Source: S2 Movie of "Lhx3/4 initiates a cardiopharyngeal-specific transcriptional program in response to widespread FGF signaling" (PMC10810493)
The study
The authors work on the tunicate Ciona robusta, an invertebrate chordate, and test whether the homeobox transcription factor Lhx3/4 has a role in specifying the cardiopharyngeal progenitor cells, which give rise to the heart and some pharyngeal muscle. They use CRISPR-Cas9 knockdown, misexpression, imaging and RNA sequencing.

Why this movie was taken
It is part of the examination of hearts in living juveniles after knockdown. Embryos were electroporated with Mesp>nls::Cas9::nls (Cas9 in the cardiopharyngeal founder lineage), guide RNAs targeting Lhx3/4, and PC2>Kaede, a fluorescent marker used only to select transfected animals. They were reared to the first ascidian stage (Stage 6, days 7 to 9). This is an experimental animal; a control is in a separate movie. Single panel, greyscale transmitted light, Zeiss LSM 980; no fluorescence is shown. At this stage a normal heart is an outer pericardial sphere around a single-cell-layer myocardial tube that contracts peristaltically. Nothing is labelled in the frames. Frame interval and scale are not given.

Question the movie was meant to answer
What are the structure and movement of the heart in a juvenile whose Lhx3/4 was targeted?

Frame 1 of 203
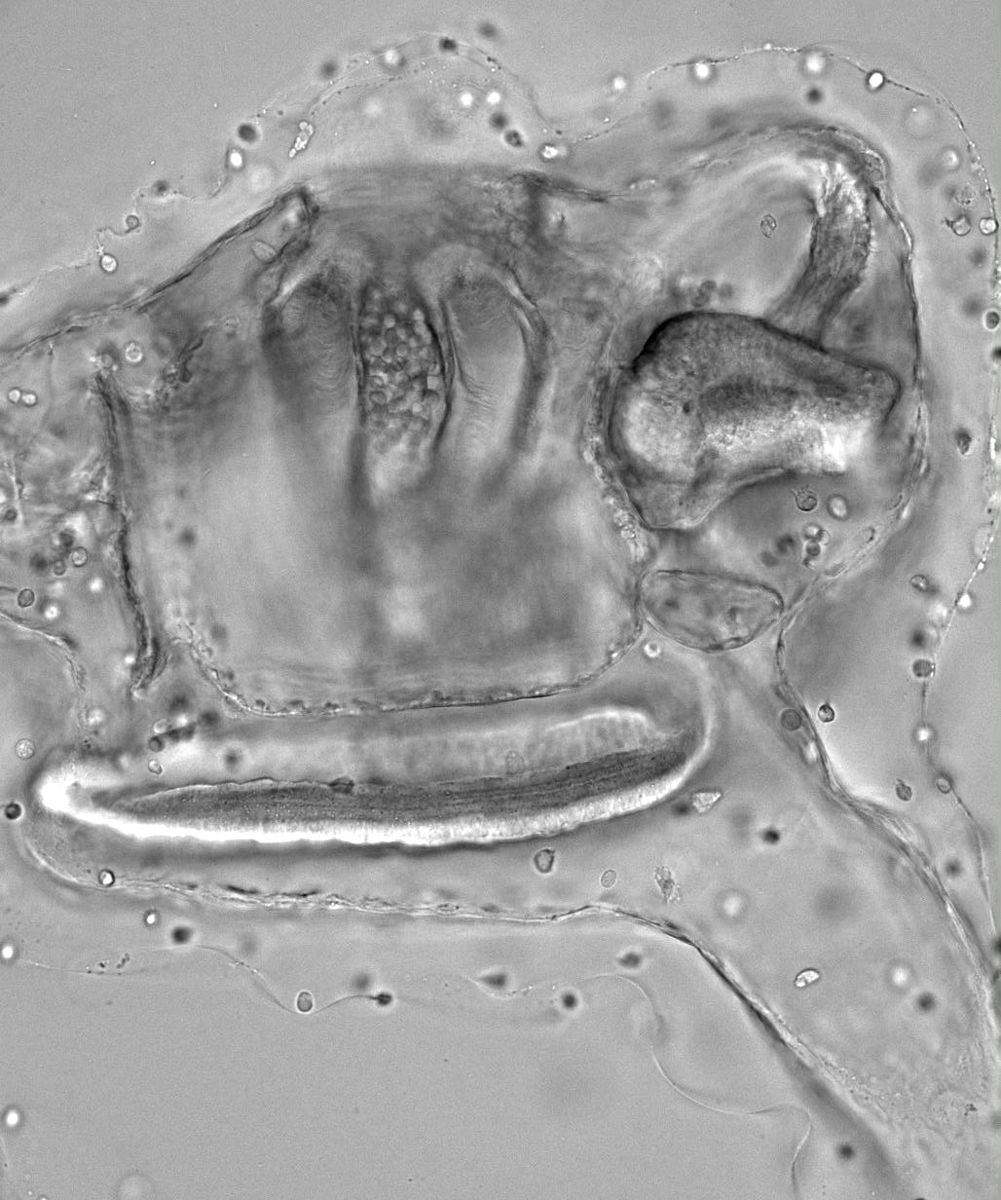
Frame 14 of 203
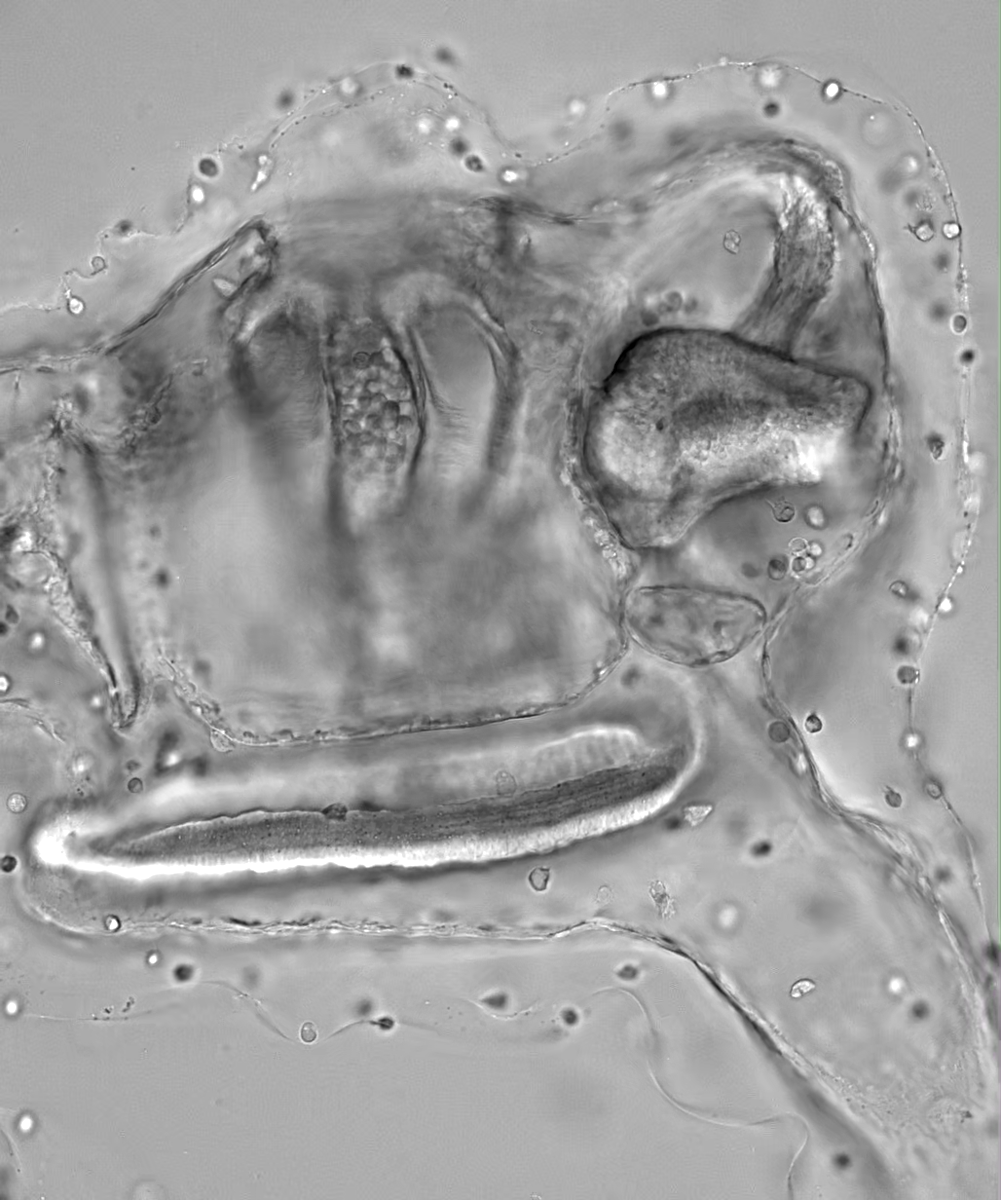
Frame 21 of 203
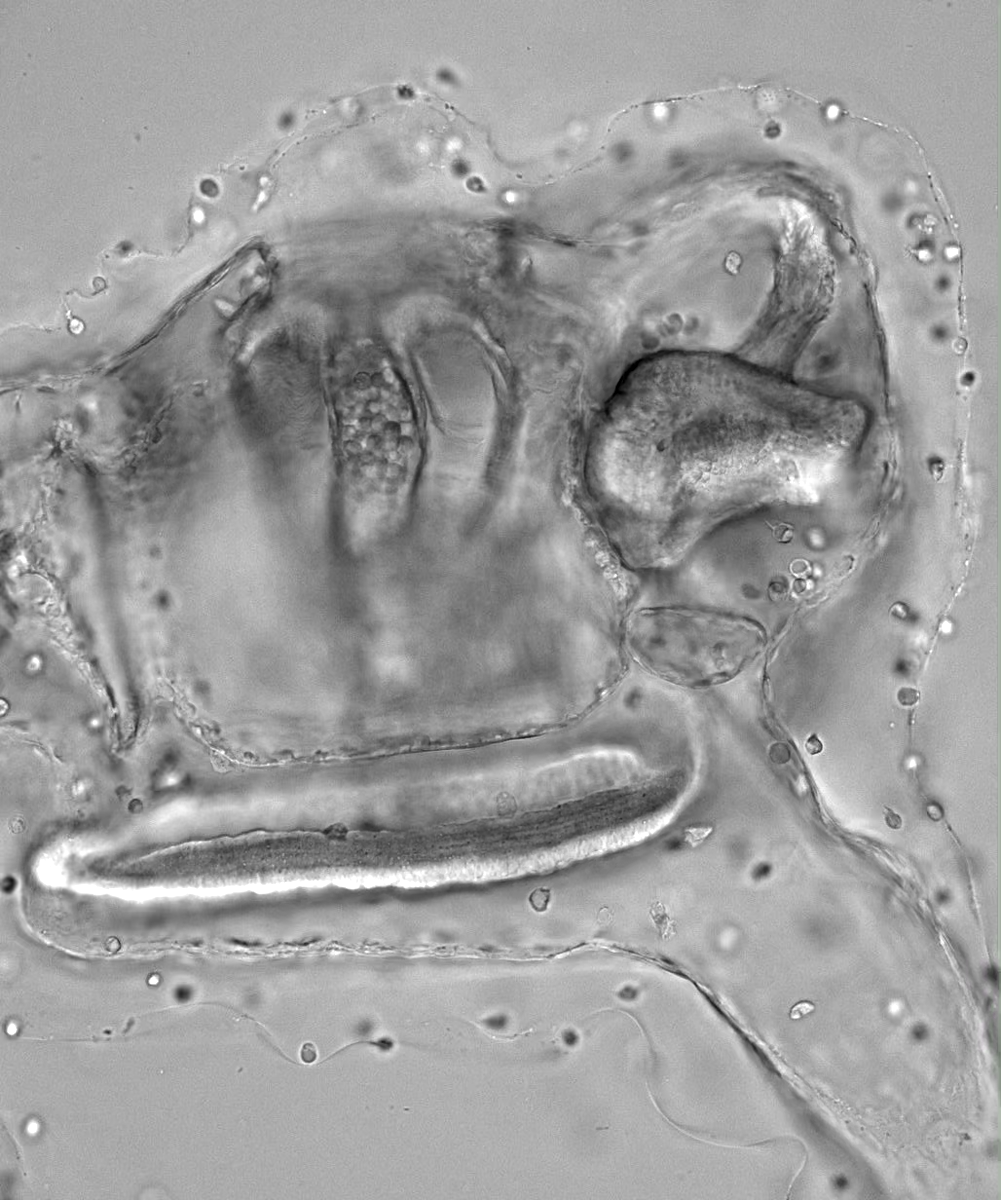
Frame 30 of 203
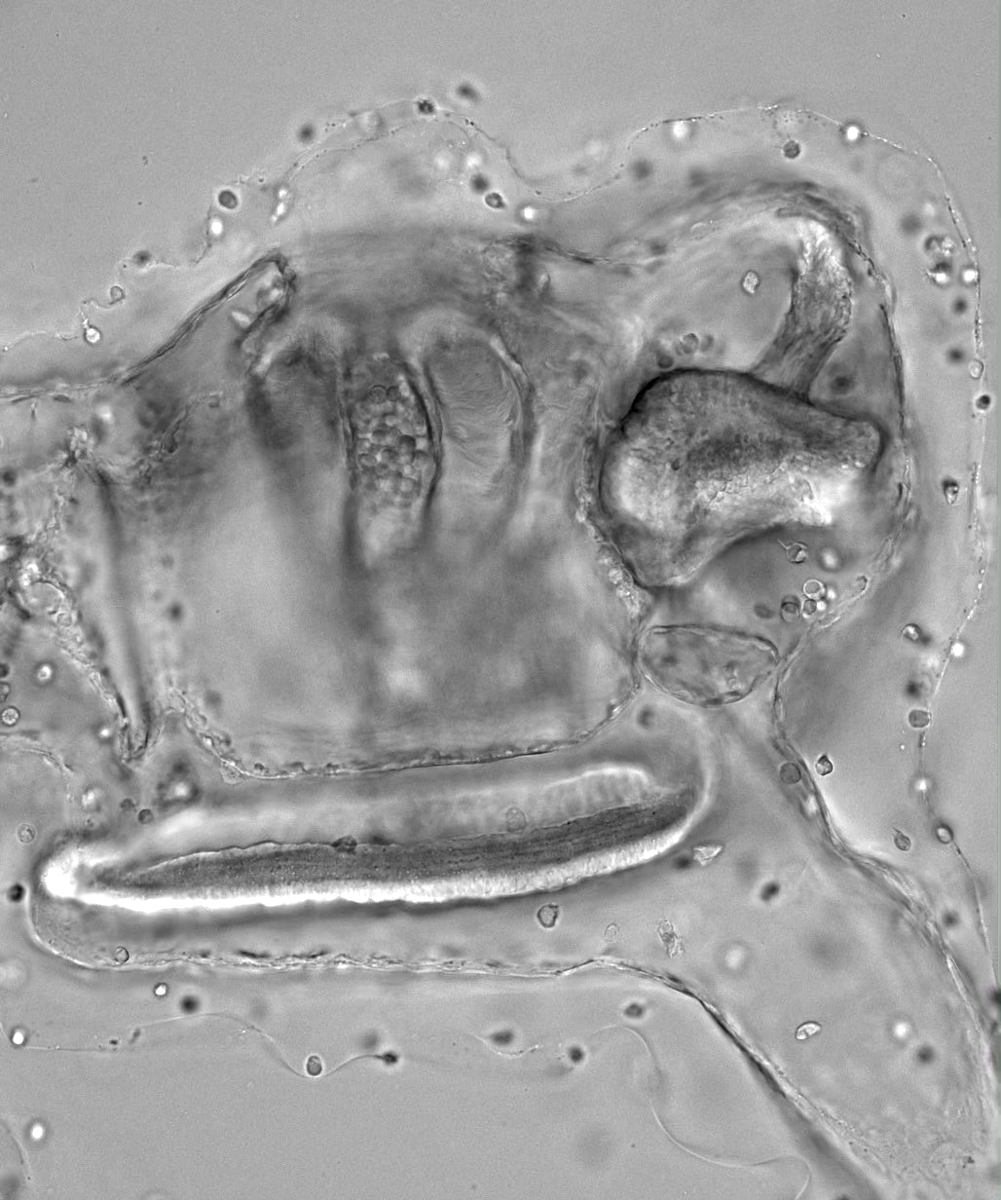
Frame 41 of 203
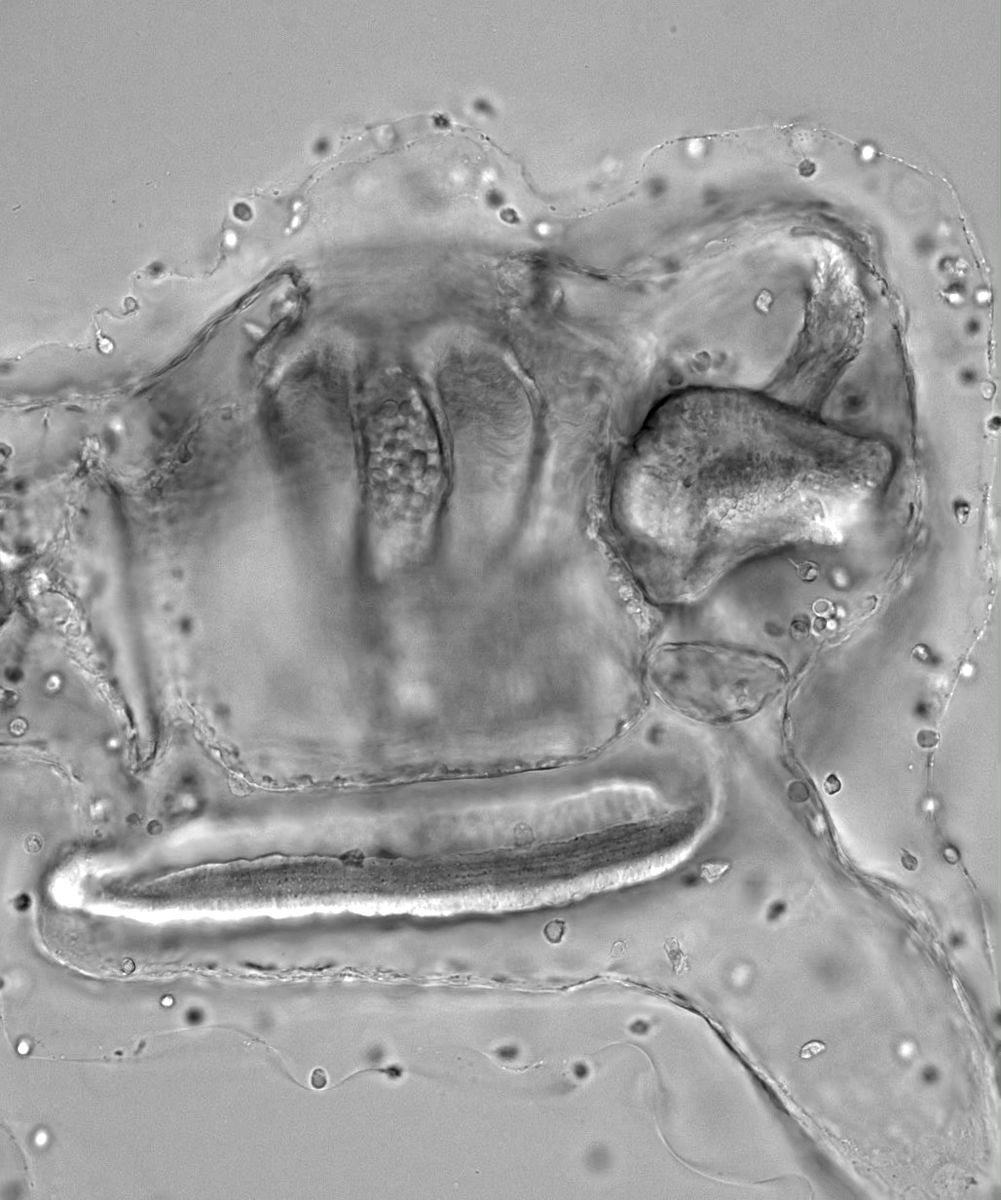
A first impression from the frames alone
Closed outer sac holds fixed, scattered cell-like bodies instead of a beating tube. Seen: the smooth oval or D-shaped sac keeps its rim and size. Inside are patches, short strands and rounded bodies whose layout stays the same outside whole-body jolts. No travelling constriction crosses it and no continuous inner wall resolves. Established: the normal tunicate heart is a myocardial tube formed continuous with the pericardium, and it pumps peristaltically. Inference: the pericardial part may have formed while the myocardial part failed to fold, stay together or contract. The bodies could be stranded myocardial precursors or shed cells like those of the pericardial body. Their stillness suggests they are attached, because free cells should jostle, above all during the withdrawals. This suggests outer-sac formation can be uncoupled from tube formation, though a single focal plane limits the claim.

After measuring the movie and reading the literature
Small still heart sac without a beating tube
In one sea-squirt juvenile whose heart-progenitor cells were targeted for loss of Lhx3/4, the outer heart sac formed but is small and shows no beat in the filmed plane, as the authors report; the few spots inside it stay almost fixed, and what they are cannot be told.

First, what could not be tested: one plane, no marker, no genotype, unknown frame interval, and one animal. The phenotype appears in 1 of 1 animal in this movie and 0 of 2 other juveniles opened; the only other knockdown juvenile, S3, beats weakly.

Within those limits the observation holds. The sac between stomach and endostyle shows at most 0.31 px of local motion outside the withdrawals, against 2.2 px in the control and 0.8-1.0 px in S3. An injected 0.5 px pulse was recovered and a 0.25 px pulse only weakly, so a smaller twitch remains possible. Frames 134-136 and 143, when the animal withdraws, are uninformative. The control rests for up to about 45 frames, against some 130 quiet frames here, so a long pause is unlikely but not excluded. The sac's area is 0.39 of one control's. The averaged image shows no tube or raphe, but a short second contour runs under parts of the rim, so 'no continuous inner wall' is fair while 'nothing inside the wall' is not.

The attachment inference weakened on checking. Across the withdrawals all 5 of 5 inside patches returned (0.94-0.98, within about 6 px), but 4 of 7 haemocyte patches outside also matched at 0.88-0.98, displaced by 6-18 px; 3 of 7 matched worse. Smaller shifts inside mildly favour anchoring. Against it, 2 of 5 inside patches had changed by frame 203 (0.65, 0.75), and over frames 21 to 203 the interior was less similar (0.778) than the outside haemocyte patch (0.824). A late focus change may account for that but I could not separate it. Between withdrawals, outside cells are nearly as still, so stillness alone proves nothing. Wall cells seen face-on are the simplest reading, then myocardial remnants, then shed cells; none is shown.

That a pericardial sac can form without a working tube fits this one animal, but cause and mechanism are untested, and a tube formed and later lost would look the same.

The main finding is the authors' own: they describe an empty pericardial cavity with no discernible myocardium, citing Fig 3J and this movie, and Fig 3J outlines this sac. The 16/35 there counts all abnormal hearts. Fig 1 and S3 Fig add nothing on juvenile hearts. The nearest independent result is PMC13078634, where loss of tachykinin or its receptor gives a hollow pericardium without marked size reduction. All that is left as new is a few unidentified, nearly fixed bodies in a single sac.

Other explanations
(1) Attached myocardial remnants or unfolded precursors, about 0.25 for the bodies. For: near-fixed layout, second contour under parts of the rim, disorganised putative myocardium in another sample (Fig 3M). Against: no local motion; the authors discern no myocardial cells. (2) Shed cells like a pericardial body, about 0.2, raised after the check. For: Ciona pericardial bodies hold haemocytes and degenerating myocytes; 4 of 7 outside haemocyte patches also reappeared close by after the withdrawals, and 2 of 5 inside patches changed by frame 203, so retained layout is weak evidence for attachment. Against: inside shifts are smaller. The last 0.05 is other content. (3) A normal heart in a long pause, about 0.08. For: the control rests for about 45 frames and S3 has quiet spells; time scale unknown. Against: longer quiet, no visible tube. (4) A tube or second heart outside the plane, about 0.10. For: single plane; the Fig 3M sample had a second small heart across the stomach. Against: the wall does not move. (5) Codec smoothing of a beat below about 0.25-0.5 px: not excluded, since the pulse was injected after decoding; the S1 and S3 movies did keep their beats.

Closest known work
PMC10810493 (opened; source): same animal, same conclusion; the fixed bodies, motion and size are not given in the passages read. PMC13078634 (opened, passages; preprint PMC12247680 also opened): nearest independent case; loss of tachykinin, or of its receptor with Mesp>Cas9, leaves a nearly hollow pericardium with beating myocardial cells absent or reduced to a small rudiment, confirmed by confocal. Different gene; those hearts were not markedly reduced in size, this sac is 0.39 of one control. PMC8166686 (opened, passages): pericardial body with haemocytes and degenerating myocardial cells, not a knockdown. PMC5023151 (opened, passages): normal pericardium and myocardium continuous at the raphe. PMC3849182 and PMC5809146 seen in search only. Left as new: only the unidentified, nearly fixed bodies in one sac.

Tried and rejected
Whole-patch differencing missed the weak S3 beat (no S3 frame below 0.9), so it could not show absence in S2; local displacement replaced it. The earlier contrast of 0.894 inside with 0.215 for one outside haemocyte rested on one cell and a small search range; with seven outside patches and a wider search it weakened and is no longer used as evidence of attachment. Some outside patches hold crowded cells, and one anchored patch (pharynx wall) also matched poorly in other pairs (0.49-0.73), so the patch test is noisy. The S2 spectral peaks at 40 and 27 frames were not taken as a beat: below 0.35 px and near the detrending scale. The 1.88 px maximum in a check lay outside the sac; restricted to the sac it is 0.31. Withdrawal frames were not taken as heartbeats. Searches for earlier FoxF, Ets or Mesp juvenile heart phenotypes found nothing closer.

